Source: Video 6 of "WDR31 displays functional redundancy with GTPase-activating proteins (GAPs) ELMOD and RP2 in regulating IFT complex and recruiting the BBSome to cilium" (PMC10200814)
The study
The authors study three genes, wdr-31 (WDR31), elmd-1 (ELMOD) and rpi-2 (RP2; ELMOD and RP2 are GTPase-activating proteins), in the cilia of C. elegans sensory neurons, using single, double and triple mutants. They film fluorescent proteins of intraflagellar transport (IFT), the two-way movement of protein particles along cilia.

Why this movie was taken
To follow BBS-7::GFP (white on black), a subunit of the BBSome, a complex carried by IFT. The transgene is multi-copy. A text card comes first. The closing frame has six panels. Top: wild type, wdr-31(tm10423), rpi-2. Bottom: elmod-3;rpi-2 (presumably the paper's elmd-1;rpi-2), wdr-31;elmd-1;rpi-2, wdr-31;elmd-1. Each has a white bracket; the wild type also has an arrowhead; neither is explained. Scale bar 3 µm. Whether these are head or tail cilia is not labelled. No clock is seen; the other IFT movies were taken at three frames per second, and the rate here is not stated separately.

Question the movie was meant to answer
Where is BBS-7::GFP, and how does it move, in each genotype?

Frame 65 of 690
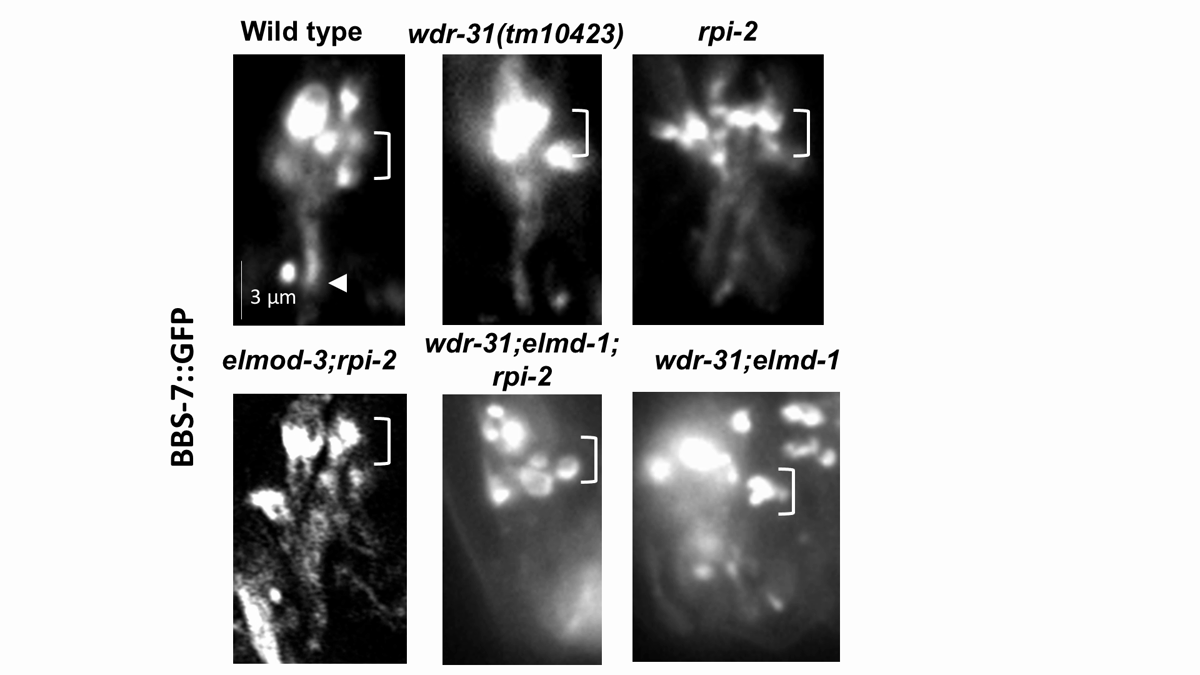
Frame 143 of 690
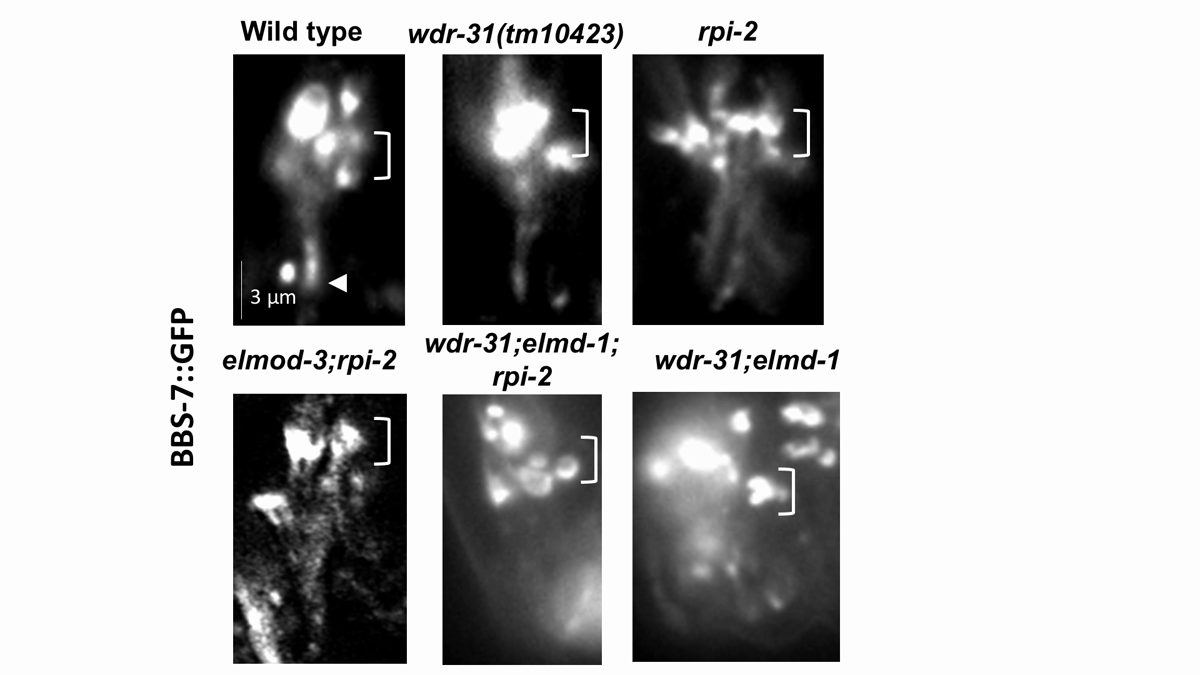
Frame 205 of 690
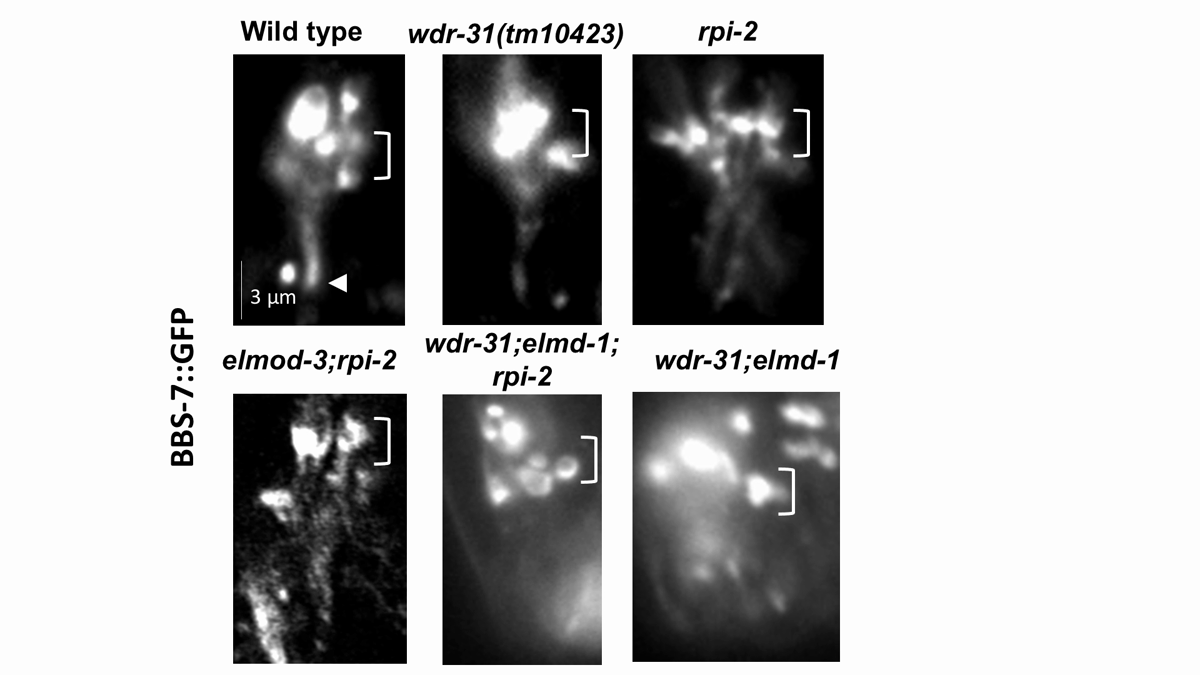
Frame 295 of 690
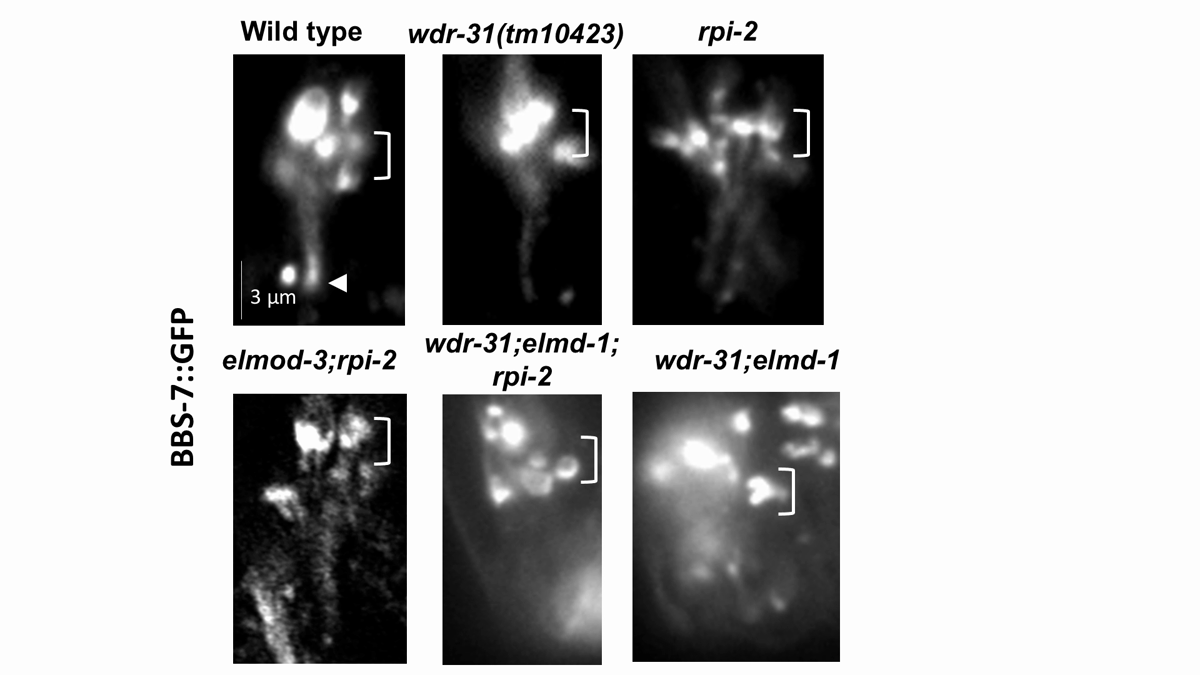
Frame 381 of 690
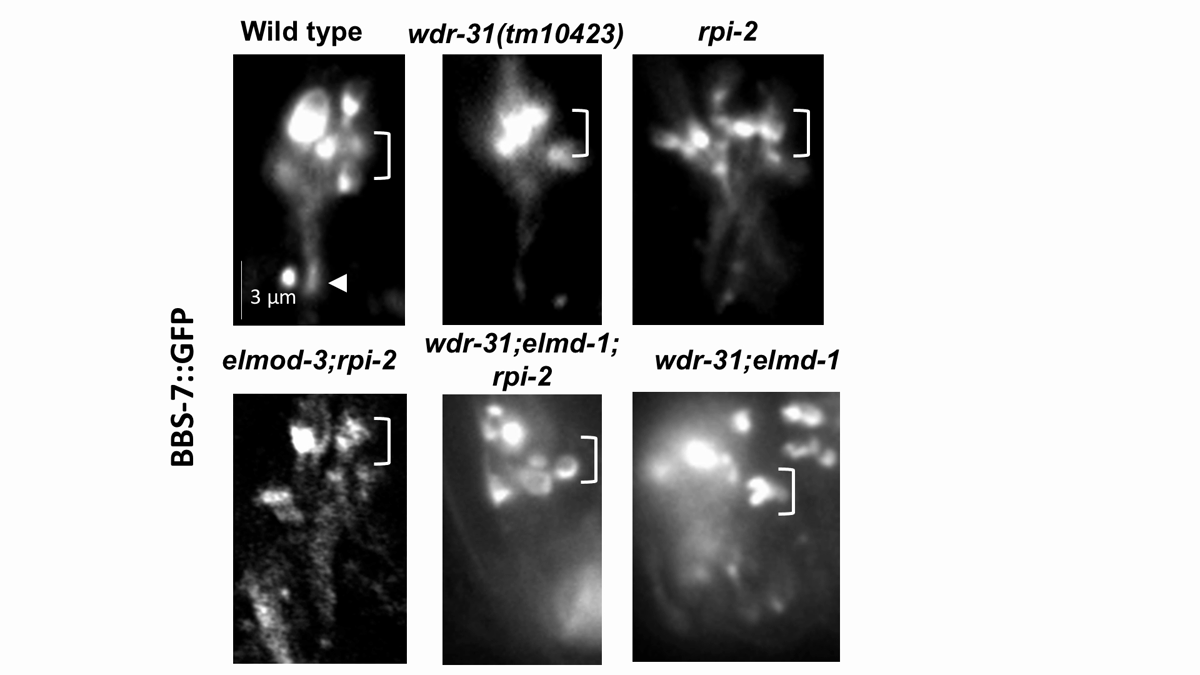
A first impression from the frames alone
BBSomes stay near the bases and no loaded shaft appears when all three genes are lost. Seen: the rounded BBS-7 pools persist through the whole clip, but no clear shaft and no travelling patch emerges from them. The unbleached restart at 671 shows none either. Wild type, wdr-31, rpi-2 and elmd-1;rpi-2 all show shafts. From the notes: triple-mutant cilia in the OSM-6 movie are near wild-type length and contain IFT-B. Inference: IFT trains may run without BBSome cargo, so recruitment or entry of the BBSome would fail separately from train movement. Haze, focus and unequal display contrast remain possible causes.

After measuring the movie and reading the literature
Cargo adaptor stays outside triple-mutant cilia
In the one filmed worm lacking all three genes, a cargo-adaptor complex sits at the bottom of the sensory cilia with no loaded shaft seen beyond it, which the source paper already reports and counts.

The decisive test, BBS-7 and IFT-B together in one cilium, cannot be run on these movies, so the claim that trains run without BBSome is untested. What follows rests on one triple-mutant panel.

In that panel (1 of 1) BBS-7 stays in rounded pools for 102 acquisition steps, with no shaft below them. Wild type, wdr-31, rpi-2 and elmd-1;rpi-2 (4 of 4) have shafts 21-53 grey levels high; the triple reads -0.5. Injected shafts of 10 grey levels or more were recovered, so one as weak as that of rpi-2 would be seen, but one below about 3-5% of pool brightness would be lost in haze.

Anterograde movement scored 5-22 in the four panels with shafts. In the triple, 428 straight paths gave at most 2.2 anterograde and 2.6 retrograde. Wild-type traffic of only 2 grey levels beat those values in 60/60 and 59/60 synthetic runs. The paper's sparse mutant traffic was missed in 45 of 60 anterograde runs at 3 grey levels. Wild-type-like flux is therefore excluded along these paths above that brightness; rare dim particles are not.

Some results cut the other way. A faint line at the left, outside my first search, is present but motionless; its identity is unknown. Haze at the right edge could hide a shaft. Retrograde scores were low even in two panels with shafts. The paper's confocal head image of the triple is not empty beyond the pools, and the tail has a very faint distal spot. The restart at 671 is a replay.

In other animals, triple-mutant tail shafts do contain IFT-B (2 of 2 movies) while IFT-A is dim. The paper finds IFT-B, IFT-A and OSM-3 flux all reduced, with BBS-7 reduced furthest, from 0.55 to 0.07 anterograde particles per second. The defect is disproportionate for BBSome, not isolated, and 58% of head cilia by implication still show some movement. Triple-mutant cilia are also shorter and misshapen on average, though not absent.

The source paper states all this, citing this movie, with images, counts, a model and a proposed docking failure. The nearest other paper I opened found BBSome reduced in cilia with IFT proteins retained, in human cells. Step-wise train assembly in worms makes BBSome-poor trains plausible. The observation is real but already published; only the same-cilium question is left.

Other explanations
1. Focus, haze, edge cropping and display scaling hide a dim shaft in this panel: about 30% as a contributor, about 8% as the whole story. For: checks. Against: confocal head and tail images also show almost no shaft.
2. Damaged or shorter cilia: about 20% as a contributor, about 5% as the whole. For: triple-mutant cilia are shorter on average (PHA/PHB and ASER P<0.0001, AWB P<0.05), often misshapen, and dye uptake is abnormal (Fig 4). Against: they are not absent there, and OSM-6 marks triple-mutant head and tail cilia.
3. General IFT entry or loading failure rather than BBSome-specific: about 35% as a contributor. For: IFT-A, IFT-B and OSM-3 fluxes all fall. Against: BBS-7 falls furthest, and bbs-8 loss alone gives similar IFT-B tip accumulation.
4. BBSome unassembled at the base: about 10%; only BBS-7 was imaged and no assembly test was found.

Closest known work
Nearest, opened: PMC10200814 (the source) has the same genotype, reporter, movie and conclusion, quantified. Nothing new is left except the untested same-cilium question.
PMC3207910, LZTFL1 (passages opened): loss of BBSome subunits or BBS3/ARL6 blocks BBSome ciliary entry in RPE1 cells; LZTFL1 over-expression lowers ciliary BBS9 while IFT57 and IFT88 are in almost every cilium. Same kind of separation; different genes and cells.
PMC4992140, HYLS-1 (passages opened): BBS-7, IFT-A and IFT-B all drop 50-75% in worm cilia; differs in that base enrichment is also lost.
PMC11970479 (passages opened): in worms IFT-B joins trains first, then IFT-A, last BBSome. Makes BBSome-poor trains plausible; these mutants are not tested in the passages read.
PMC13528428 (passages opened): 2026 WDR-31 follow-up that cites BBSome recruitment as established.
PMC3434251, Wei 2012 (not openable): known only from the source's account, BBSome held at the base in dyf-2 and bbs-1 while anterograde IFT-A/IFT-B association persists.

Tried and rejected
Slant-sum kymograph z-score: its control left z of 4-5 in triple and double, so it was replaced. First motion scan (126 paths): too narrow, widened to 428 paths, which raised the triple maxima from 1.70/2.06 to 2.21/2.55 and so raised the detection limit. Right-edge ridge in the triple: edge artefact. Left line: no motion, identity open. Restart at 671 as independent support: replay. Missing cilia: rejected. wdr-31;elmd-1 ridge as a shaft: a row of spots. Normal trains without BBSome: rejected as worded. Script error in a check, rerun in a check.

